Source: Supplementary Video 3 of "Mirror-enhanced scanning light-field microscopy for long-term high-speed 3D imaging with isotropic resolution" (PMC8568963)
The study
The authors place a tilted mirror beneath the sample in a scanning light-field microscope (sLFM), so that a direct and a mirror view are recorded in one image and combined computationally into a 3D volume (MiSLFM). They compare it with sLFM without the mirror view in several living samples.

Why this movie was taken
It tests the method on light-sensitive, motile cells. Live Dictyostelium discoideum (dajumin-GFP/myr-mRFP) are free to crawl on the mirror surface, in water. In the paper's figure of this experiment, magenta is the contractile vacuole marker (GFP, 488 nm) and cyan the cell membrane marker (mRFP, 561 nm); the movie appears to use the same colours. 60×/1.1 NA objective, 33° mirror, 2 volumes per second. Left: sLFM; right: MiSLFM, both 3D renderings in a gridded box. The printed clock runs from 0.0 to 157.5 sec. There is a scale bar, but its label is not clearly readable.

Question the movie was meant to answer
How do the cells and their labelled structures look and change over time in 3D, and how do the two reconstructions compare?

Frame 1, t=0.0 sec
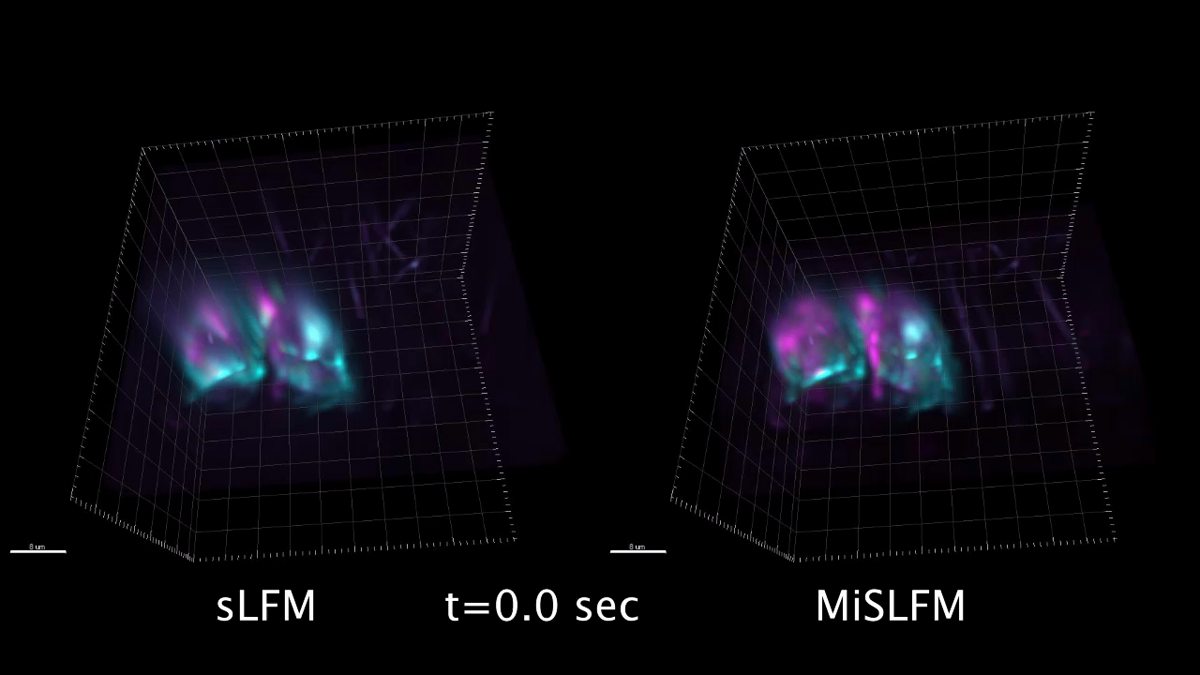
These are Dictyostelium amoebae, wall-less cells that crawl by pushing out actin-driven protrusions and pulling in their rear. In water they face constant osmotic inflow. From other work, their contractile vacuole system, a network of tubules and bladders, collects that water with the help of proton pumps; bladders swell, dock at the plasma membrane and expel their contents through a brief fusion pore, then collapse back into the network. Dajumin-GFP marks this system and stays largely in it through discharge, while myr-mRFP is anchored in the plasma membrane and probably also labels membrane taken up from it. The movie can therefore test whether vacuole remodelling and crawling are followed together, in 3D, without light stress stopping either.

At the start, two cell bodies, probably two neighbouring amoebae, lie side by side. The first has a strong myr-mRFP edge along its lower side. The second holds a compact, rounded myr-mRFP body, as bright as that edge, about 3 µm across in MiSLFM. It is probably internal membrane: other work places a slow recycling compartment beside the Dictyostelium nucleus (PMC3586950), though a deep fold could look similar. Dajumin sits in several patches in the first cell and in an elongated structure near the boundary between the two, so the vacuole system is distributed rather than one round bladder. In sLFM the myr-mRFP body stretches to about 6 by 3 µm, so elongation there should not be read as cell shape. One frame cannot show filling, discharge or direction of travel.

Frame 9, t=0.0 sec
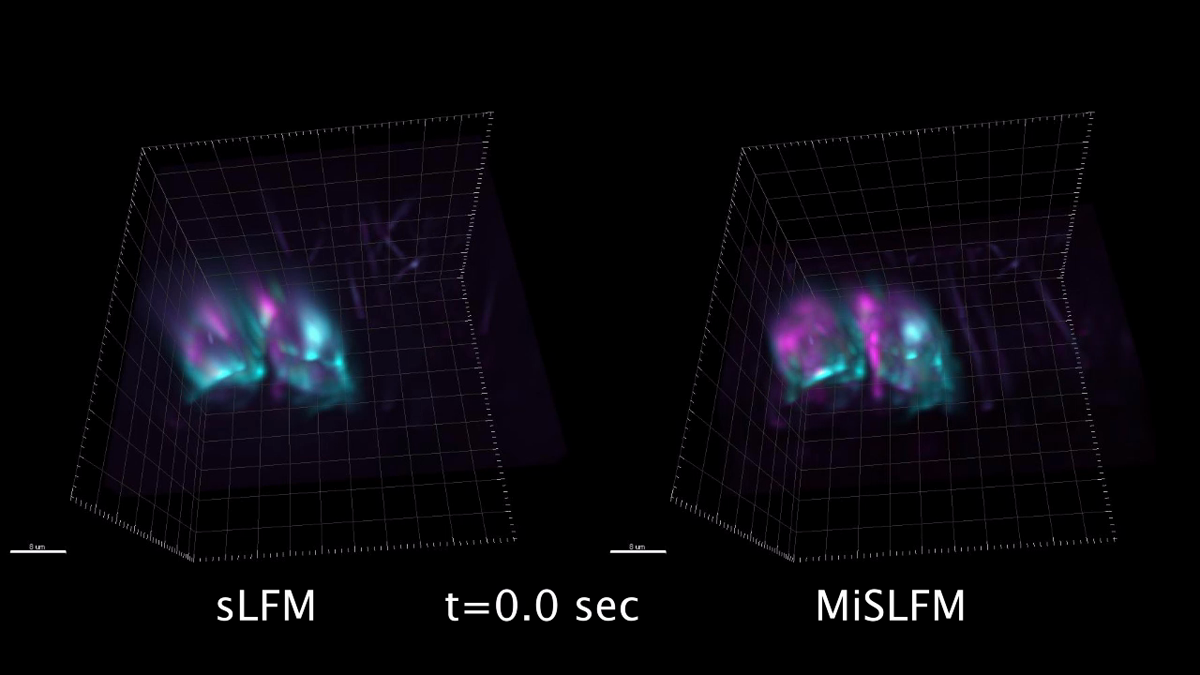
The amoebae show no biological change here, because no time has passed: the clock still reads 0.0 sec, and both the dajumin-marked vacuole system and the myr-mRFP membrane keep the same positions and shapes in both reconstructions. The same volume is being held on screen, so this stillness says nothing about whether the cells are resting, whether a bladder is paused before discharge, or whether light has slowed them.

The held view remains the baseline for what follows. The dajumin structure near the boundary between the two cell bodies, the dajumin patches in the first cell, the rounded myr-mRFP body in the second cell and the membrane-rich edges are the places to watch. In other work, dajumin-labelled vacuoles of normal cells in water lasted about 34 s on average from appearance to expulsion (PMC7262877). Recording at two volumes per second could resolve such a cycle, but what can be followed here depends on how many of those volumes the movie shows.

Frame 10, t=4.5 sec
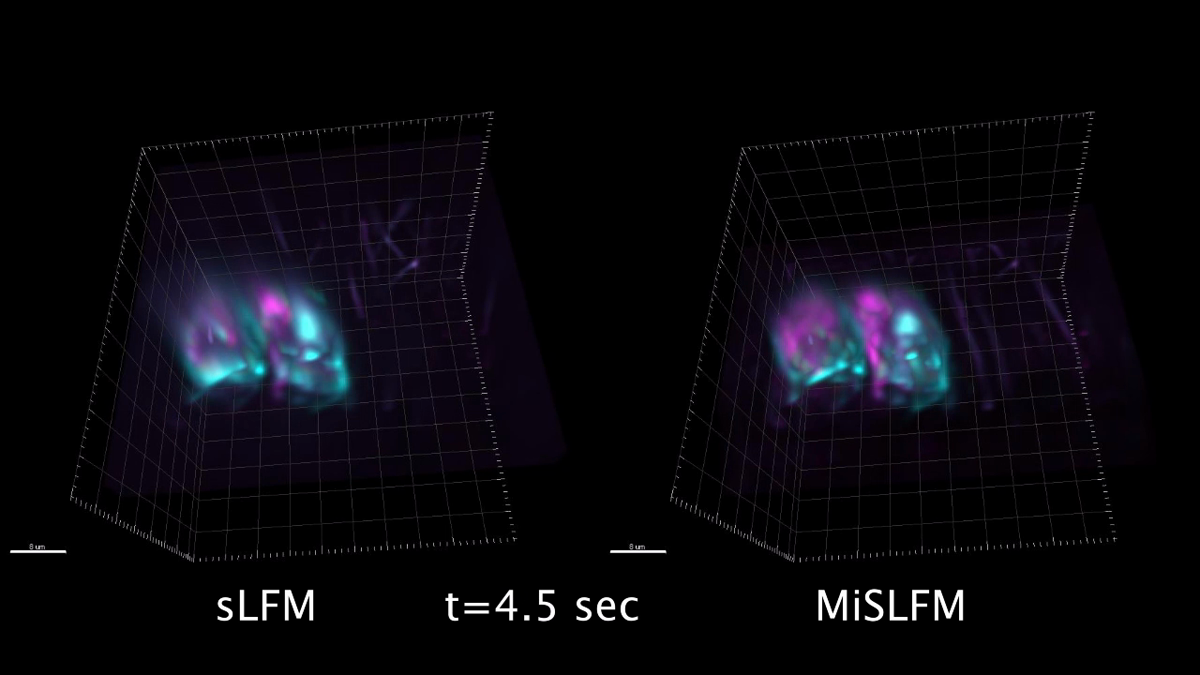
The contractile vacuole system is rearranging within seconds while both amoebae stay essentially in place. Beside the boundary between the cells, the narrow dajumin band has widened at one end into a broader patch, seen in both reconstructions, and in the first cell the dajumin patch at its far margin has become fainter and more diffuse. Vacuole membrane is probably being redistributed between tubules and bladders, perhaps as a bladder fills. However, dajumin marks membrane rather than water, and a turn of the structure toward the viewer could look similar. The clock has jumped 4.5 sec in one step, so a discharge in between could be missed; none is shown.

The second cell's outer lower margin has drawn in slightly and looks more sharply bounded, consistent with a small local retraction driven by cortical actomyosin. Its rounded myr-mRFP body keeps its compact form, as an internal compartment would, while the smaller membrane patches around it change shape, which fits mobile folds. The first cell's membrane-rich edge barely moves, so this is local shape change, not yet crawling.

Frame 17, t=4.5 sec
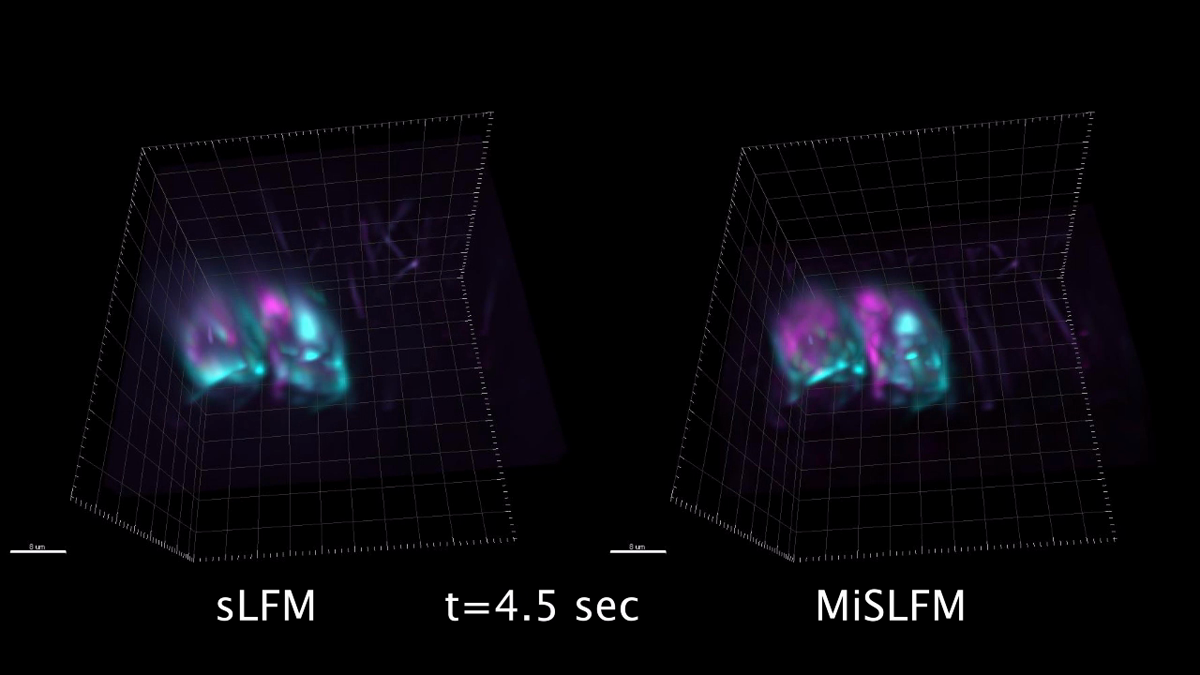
The amoebae show no biological change here, because no time passes for them: the clock stays at 4.5 sec, and the broadened dajumin patch by the cell boundary, the diffuse dajumin in the first cell and the myr-mRFP edges and patches are all the same in both reconstructions. One volume is being held on screen, so the stillness does not mean that the bladder has paused before discharge, that the second cell's margin has stopped retracting, or that light has slowed the cells.

The open question is what the broadened dajumin patch does next. If it is a filling bladder, it should round up and then collapse, a cycle that took about half a minute in other work (PMC7262877). If the band has only turned toward the viewer, it should narrow again without any collapse. A collapse that falls between displayed volumes would be hard to tell from either.

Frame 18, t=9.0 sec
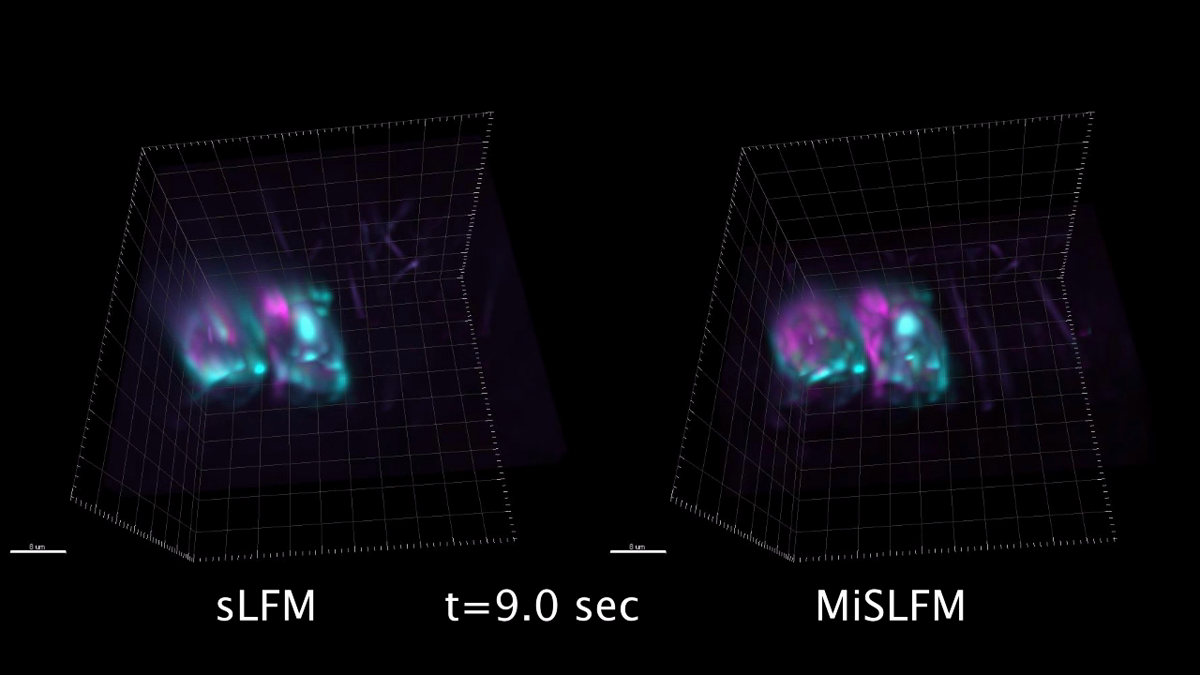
The second amoeba is extending membrane at its upper outer end. A cluster of small myr-mRFP-rich lobes now stands where only a faint trace lay at 4.5 sec, clear in sLFM and dimmer in MiSLFM. Growth within 4.5 seconds fits local actin-driven protrusion, perhaps small pseudopods or ruffles; pressure-driven blebs are also possible, and without an actin marker the two cannot be separated. Meanwhile, the first cell's pointed lower outer corner has drawn in and rounded, probably by cortical contraction. Both cell bodies stay in place, so these are local shape changes rather than net crawling.

The broad dajumin patch by the boundary persists, with neither a clear rounding-up nor a collapse, so filling and a turned band both remain possible. In the first cell, MiSLFM shows dajumin arranged more like a ring around a dimmer centre. This could be vacuole membrane around a fluid-filled bladder, or tubules spread beneath the cell surface.

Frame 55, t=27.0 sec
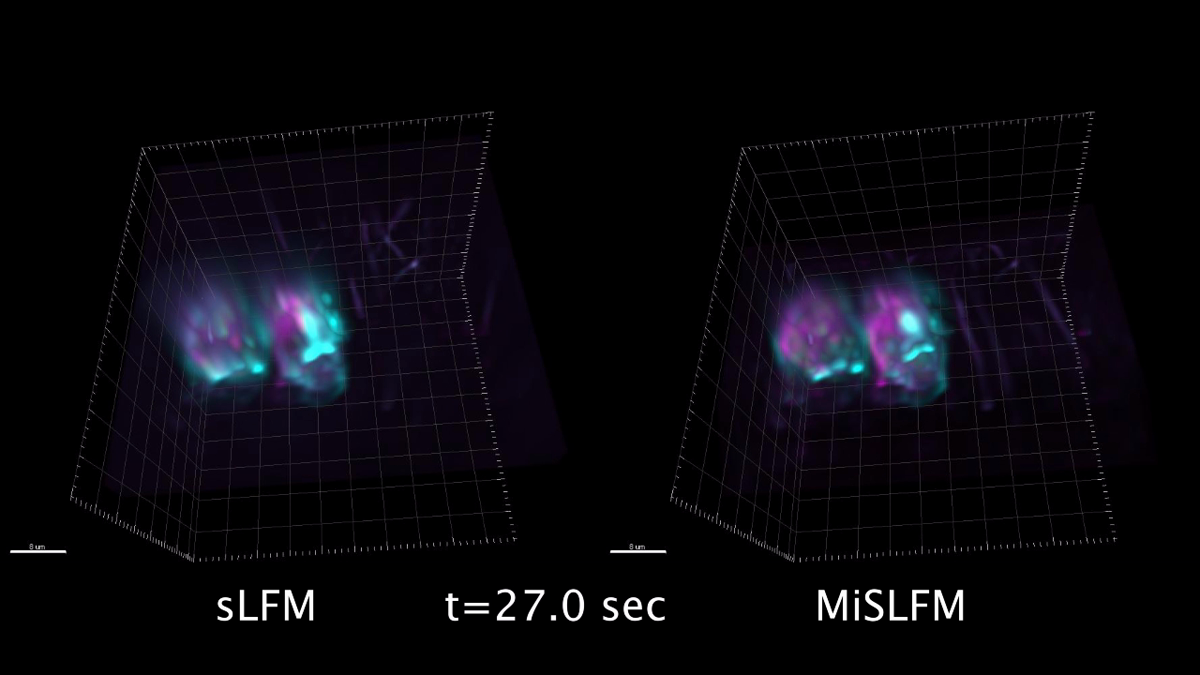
The second amoeba is shifting its membrane activity from its upper outer end to a new site across its middle, while neither cell body travels more than about 1 µm. Its myr-mRFP-rich lobes extend by about 13.5 s, then lie along the outer flank and partly recede by 27 s. A curved myr-mRFP band lengthens and strengthens from about 22.5 s just below the rounded myr-mRFP body. MiSLFM keeps the thin band and the body apart, whereas sLFM merges them into one thick block, which would be misread as a single large membrane structure. The band is probably an actin-driven ruffle or cup on the near surface, perhaps macropinocytic; an inward fold is also possible. The bright lower outer corner fades and rounds, consistent with local retraction.

The second cell's vacuole system is also redistributing. Its broad dajumin patch by the boundary dims from 9 to 18 s and partly recovers at 22.5 s, while the band below it stays strong until 18 s in MiSLFM and then fades; by 27 s dajumin spreads more widely through that side of the cell. This fits membrane passing between bladders and tubules, perhaps after discharge, but no rounding-up or abrupt collapse shows that. In the first cell, the ring-like dajumin becomes patchier, weakening the case for one stable bladder.

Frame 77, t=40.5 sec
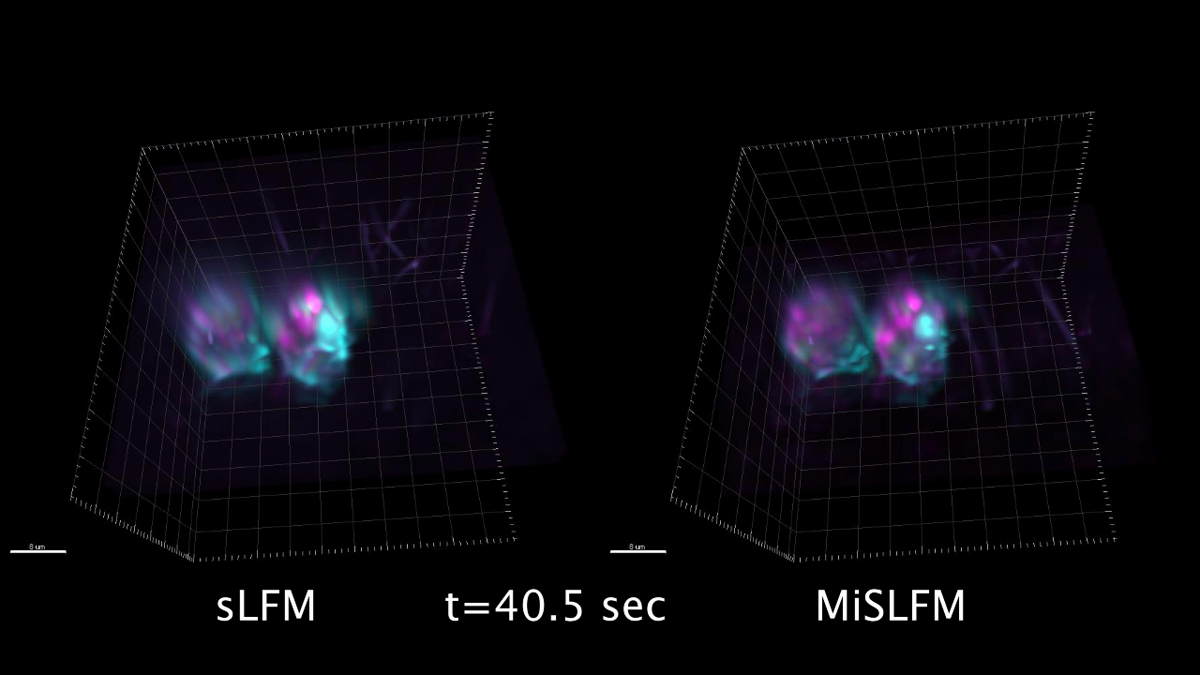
The second amoeba's vacuole system is gathering into compact compartments. Dajumin, spread along the inner side at 27 s, brightens near the upper end from about 31.5 s, and by 40.5 s MiSLFM resolves several rounded patches. Tubules are probably converging into bladders as they take up water, though no hollow lumen is visible and clustered tubules could look the same. No patch can be followed through discharge.

Its curved myr-mRFP band shortens and breaks into small patches by 36 s, so it was a transient fold or ruffle; whether it closed into a macropinosome is not shown. The outer flank keeps remodelling and a faint extension spreads from its upper outer end, while the lower end and inner margin draw in slightly, suggesting a modest shift of the body in that direction.

In the first cell, the bright lower edge fades, mainly after 36 s, as small membrane lobes or folds gather at the corner facing its neighbour. Its far margin also draws in slightly, which fits local retraction paired with protrusion but is not yet sustained crawling.

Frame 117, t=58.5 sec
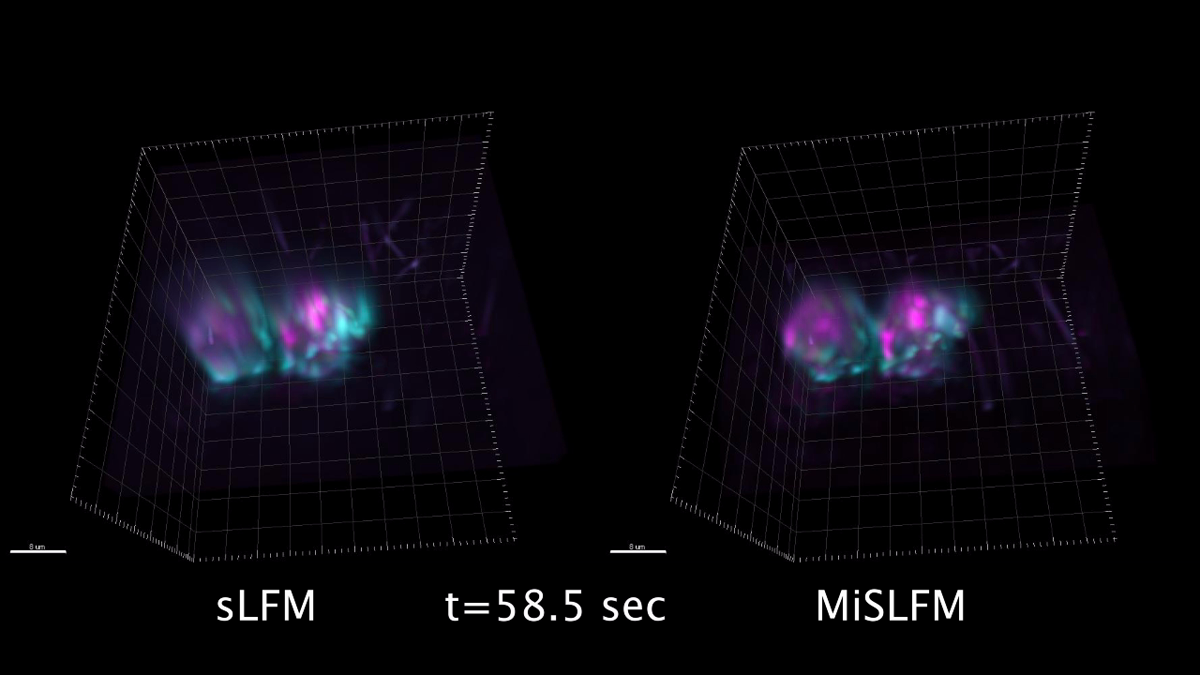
The second amoeba is now reshaping along a consistent axis, extending toward its upper outer end while its lower end pulls in. The faint extension seen at 40.5 s gains myr-mRFP signal and reaches about 3 µm farther outward. A pointed lobe on the outer flank, clearest at 49.5-54 s, merges into this lobed front by 58.5 s. Over the same period the lower margin rises steadily, probably actin-driven protrusion coupled to myosin-driven retraction. This supports the modest shift suspected earlier, although the cell's centre moves only about 1 µm, so the cell has stretched more than travelled. The rounded myr-mRFP body is carried outward toward the base of the front and dims in MiSLFM, staying bright in sLFM, so it moves with the cell's contents.

Its vacuole system remains clustered behind the front. Upper dajumin patches turn diffuse near 49.5 s, then regroup into a brighter, elongated mass, while another patch strengthens near the boundary. Bladders may be emptying and refilling, but moving tubules would look similar.

In the first cell, the lobes facing its neighbour recede after 49.5 s and the lower edge brightens again, so that protrusion was short-lived.

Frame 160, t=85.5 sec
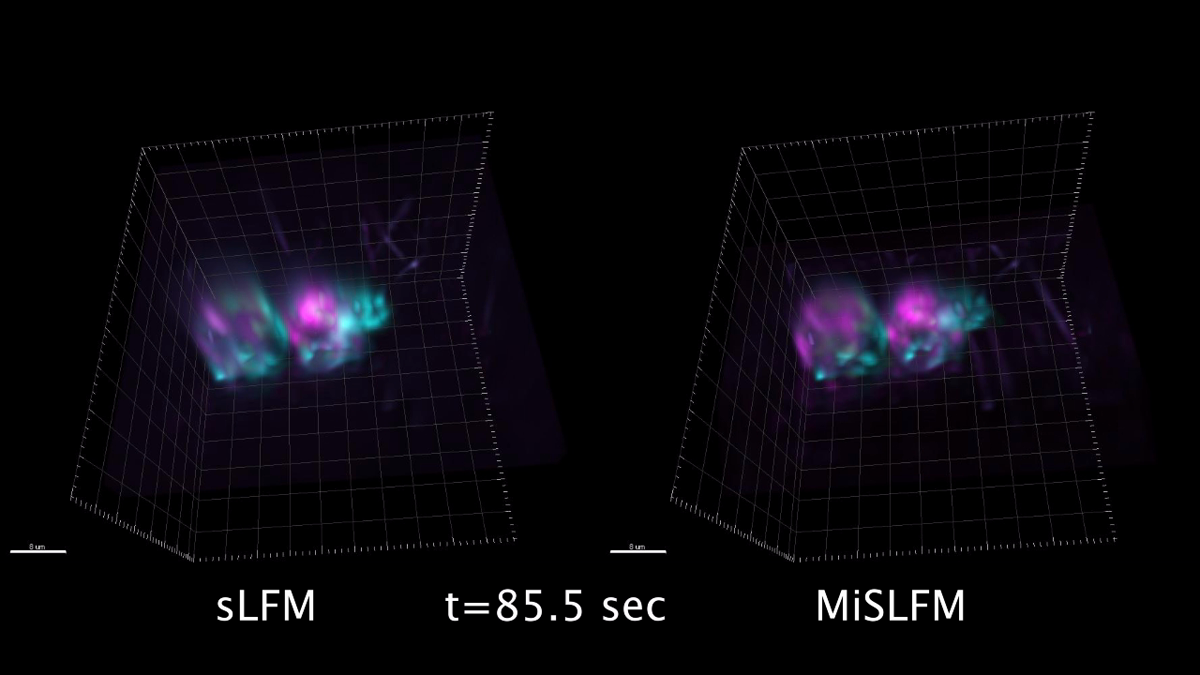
The second amoeba is pushing its front out into a distinct lobe, joined to the body by a narrower neck. Advance is slight until a small myr-mRFP tip appears at about 72 s, then quickens through 81-85.5 s. Little dajumin enters the lobe, as expected if a dense actin network excludes organelles; the dimmer, rounded myr-mRFP body sits at its base rather than inside it. At 81 s sLFM shows membrane spots in the lobe ringing a dim centre, perhaps a ruffle or macropinocytic cup seen face-on; no closure is visible, and MiSLFM shows the lobe more dimly.

Behind the front, the elongated dajumin mass becomes a compact, rounded body by 81 s, while the lower patch near the boundary fades late. Vacuole membrane is probably gathering; whether it surrounds fluid is unclear, because the body has no visible lumen and no collapse appears.

In the first amoeba, MiSLFM shows a dajumin spot strengthening at the far margin at 67.5-76.5 s and dimming by 81-85.5 s, barely seen in sLFM. This could be a bladder filling and emptying at the rear, or tubules gathering and dispersing. That margin draws in by about 2 µm while the lower membrane edge breaks into patches spreading toward its neighbour, suggesting rear retraction paired with new surface folding.

